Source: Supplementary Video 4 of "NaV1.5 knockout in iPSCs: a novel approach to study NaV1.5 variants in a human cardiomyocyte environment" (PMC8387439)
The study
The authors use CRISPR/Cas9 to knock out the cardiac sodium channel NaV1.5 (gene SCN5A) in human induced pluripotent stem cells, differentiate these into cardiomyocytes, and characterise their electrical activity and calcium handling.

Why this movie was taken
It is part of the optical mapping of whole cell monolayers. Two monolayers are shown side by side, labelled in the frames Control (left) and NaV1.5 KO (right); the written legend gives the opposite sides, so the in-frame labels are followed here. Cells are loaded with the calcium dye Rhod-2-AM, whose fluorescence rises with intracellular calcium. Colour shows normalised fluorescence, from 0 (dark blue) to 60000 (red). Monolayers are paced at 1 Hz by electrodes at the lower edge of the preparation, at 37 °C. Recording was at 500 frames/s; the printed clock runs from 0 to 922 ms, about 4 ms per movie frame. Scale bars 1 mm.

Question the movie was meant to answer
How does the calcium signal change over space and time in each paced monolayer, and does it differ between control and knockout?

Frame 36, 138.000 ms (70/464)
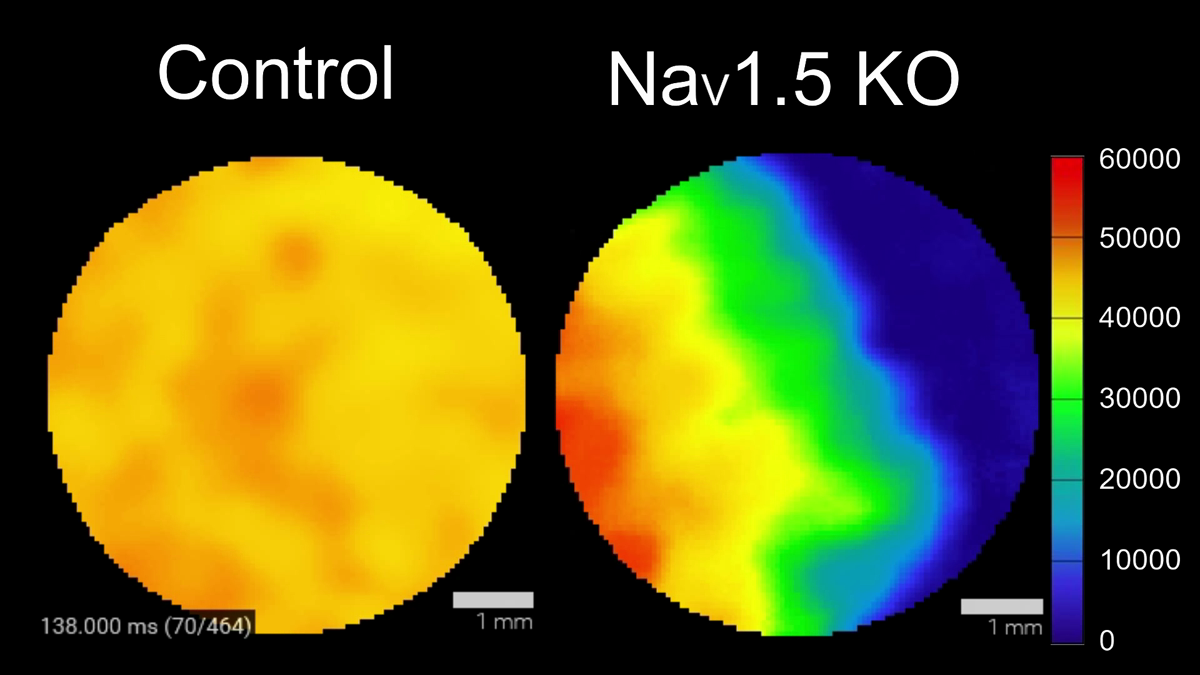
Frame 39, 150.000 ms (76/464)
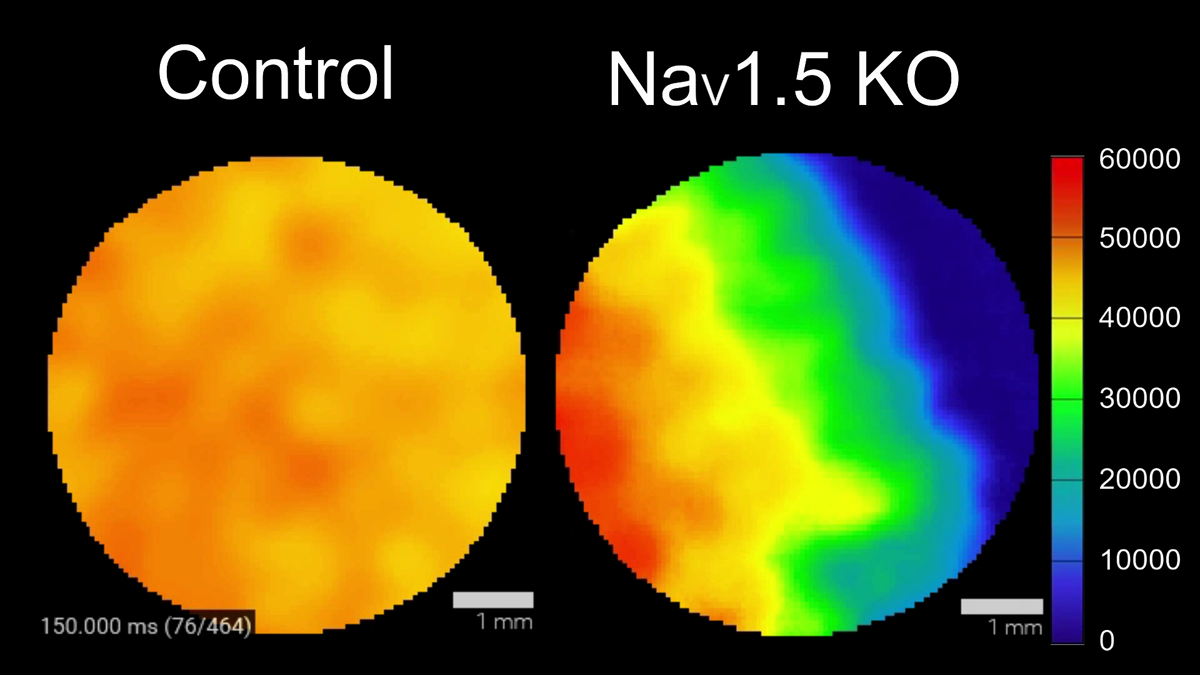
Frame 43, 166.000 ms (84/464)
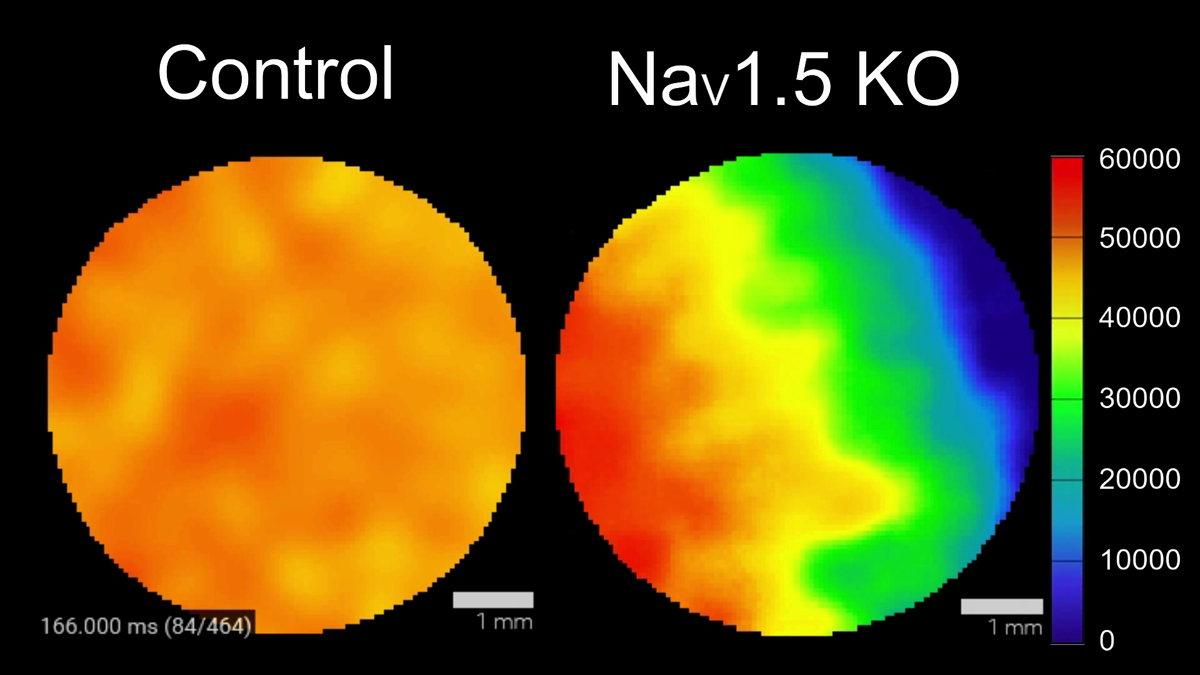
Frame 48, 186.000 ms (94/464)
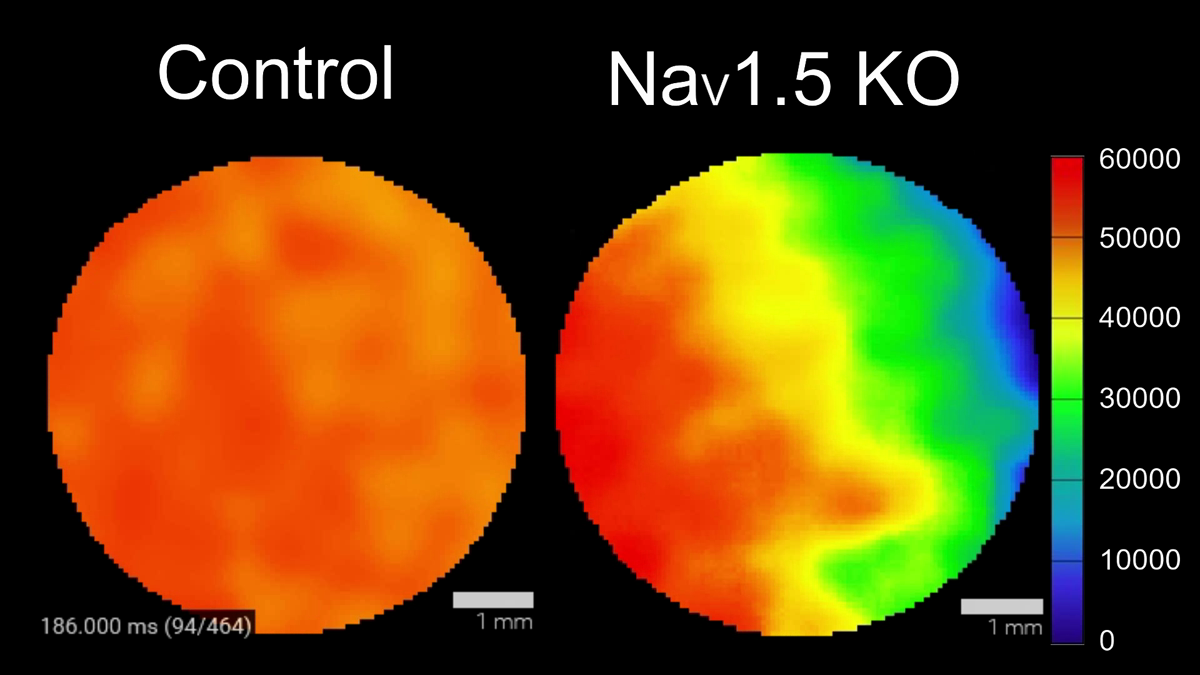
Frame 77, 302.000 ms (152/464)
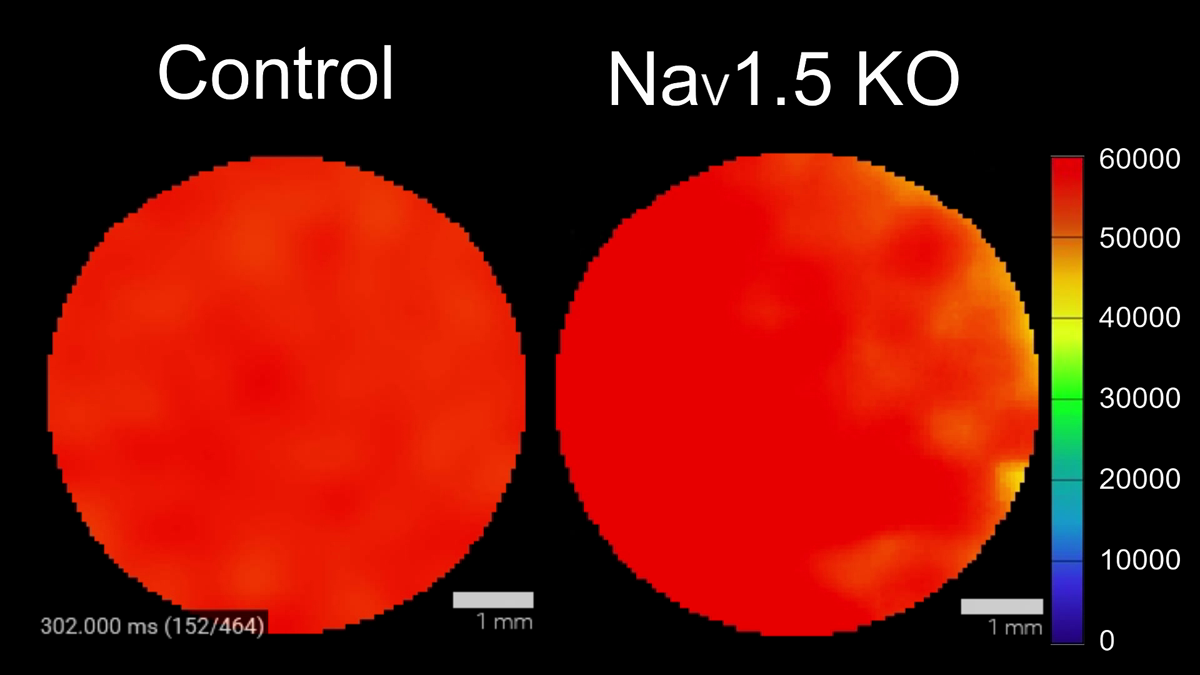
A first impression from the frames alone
A tongue of fast-filling, early-relaxing cells beside a lasting calcium step. Seen: cells along the bulge rise ahead of the patch beyond the notch, leaving a steep step that hardly moves while both climb. The same tongue is the first mid-sheet region to relax (from about frame 100), and its outline is still faintly visible after 800 ms. The notes estimate that the tongue falls about 50 ms earlier than expected from its own firing time. Inference: late firing explains the patch but not the tongue, so two things may meet here: a line of weak coupling that delayed the wave, and a strip of cells with faster calcium cycling or a shorter action potential. A strip of more aligned, better coupled or more mature (or atrial-like or nodal-like) cells could do both. Neither subtype nor alignment is visible.

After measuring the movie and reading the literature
Fast-filling calcium patch that also empties early
In one beat of one sheet of heart cells lacking a sodium channel, a patch of about 1.6 square millimetres fills with calcium faster than its neighbours and empties about 45 ms early, although the wave crosses its border at normal speed; the cause is untested and could include movement of the beating cells.

The sheet cannot be tested for cause. It was filmed for one beat, without voltage, possibly while contracting, and was not stained. What follows describes one patch in one sheet.

The patch is there. Decoded back to fluorescence, a strip at lower right rises from 15k to 50k in 81 ms, against 142 ms below it and 133 ms above. It falls through 40k about 45 ms earlier than its firing time predicts, the most negative departure in the area analysed. The connected area is about 1.6 mm2. The step at its lower edge barely moves, and a trace lasts beyond 800 ms.

The reader proposed a line of weak coupling plus cells that cycle calcium faster. The coupling line is not supported: at the foot of the transient the wave crosses the border at 3.1-3.3 cm/s, the sheet's usual speed. The step appears higher up, where the flank rises slowly. Faster removal is not supported either: the fall from 50k to 20k takes about 255 ms in all three places.

What remains is the rise. The lead over the patch below grows from 14 ms at the foot to 86 ms, then holds at 75-81 ms through the fall. This suggests that early emptying is mostly carried over from fast filling. Three results limit that. Aligning on the 50k rise still leaves 20 ms unexplained. Time above 40k is 23-31 ms shorter than in the flanks, so a shorter action potential may contribute. And the link is no general rule: elsewhere in the KO sheet 9 of 11 rise extremes agree with the fall (correlation 0.50), in control 8 of 13 (0.42), and less with another threshold.

Movement is the main rival. Blebbistatin is listed for voltage only, though one sentence hints at wider use; KO cells beat in S2; strip and flanks deviate as mirror images. The steady lag on the fall argues against it without excluding it.

Patchiness is not special to the knockout: control calcium varies more (28.8 against 13.9 ms), and both voltage sheets vary too.

The paper calls propagation uniform and maps activation only. Regions of different action potential shape without conduction delay are known in stem-cell-derived heart tissue (PMC4700458). This is a probable, modest new case in calcium.

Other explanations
1. Contraction artefact, whole or large part: about 30%. Methods list blebbistatin for voltage recording only; a Results sentence says beating was measured 'before the addition of blebbistatin', so use here is unclear. KO cells beat visibly in S2 (frame deviation 5 to 19 per beat; a different, unpaced field). Rhod-2 was used at one wavelength. Tongue and flank deviations are mirror images (-0.94 and -0.95), as a signed movement signal could give. Against: near-constant lag from 55k to 15k on the fall. Not excluded; needs blebbistatin or motion tracking on raw frames.

2. Shorter action potential in the tongue, as a contributor: about 25%. For: shorter time above 40k, and the -20 ms left over. Against: time above 50-55k is like the flanks; it does not explain the fast rise. Untested without voltage.

3. Weak-coupling line delaying the wave: under 5%. Normal speed at 10k and 15k.

4. Faster calcium removal: about 5%. Fall from 50k to 20k is 254 against 257 and 255 ms.

5. Display gain or clipping: under 5%. Higher gain gives a fast rise but a late fall (inference).

6. Optical blur of a travelling wave: under 5%. At about 3 cm/s, 50-60 ms of extra rise needs nearly 2 mm of blur (inference).

Rivals 1 and 2 may act together with local kinetics, so the figures do not sum to 100%.

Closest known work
Nearest: PMC4700458 (opened, passages). Paced hESC-CM clusters, voltage mapping in blebbistatin: distinct mm-scale regions of long or short APD, similar cells grouped locally, conduction delay ruled out. Same: patchy kinetics without conduction delay. Differs: voltage, clusters, no NaV1.5 loss. Left as new: only that one patch in a calcium-mapped sheet pairs fast filling with early emptying.
PMC10952556 (opened, passages): contraction distorts repolarisation in optical mapping; supports rival 1.
PMC7844414 (opened, passages): iPSC-CM monolayers, voltage conduction only.
PMC10076390, PMC9676373, PMC10487143: seen as search results only.

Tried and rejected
Coupling line: normal speed at low thresholds. Faster removal: same 50k-20k interval. Separate early relaxation: reduced, not abolished (-20 and -14 ms remain). 'Rise sets fall' as a rule: fails as a general claim. KO-specific patchiness: not supported. Residual spread of fall times, SD: KO calcium 13.9 ms (10.1 without tongue and flanks), control calcium 28.8 ms, KO voltage 12.8 ms, control voltage 24.7 ms; control values in a check leave out the printed clock, which had affected a check. Previous-beat tail: tongue darker in frames 9-14 (about 1,500 against 2,500-2,600), too near the scale's floor to count as a repeat. Optic flow in S2 failed; strain unusable.

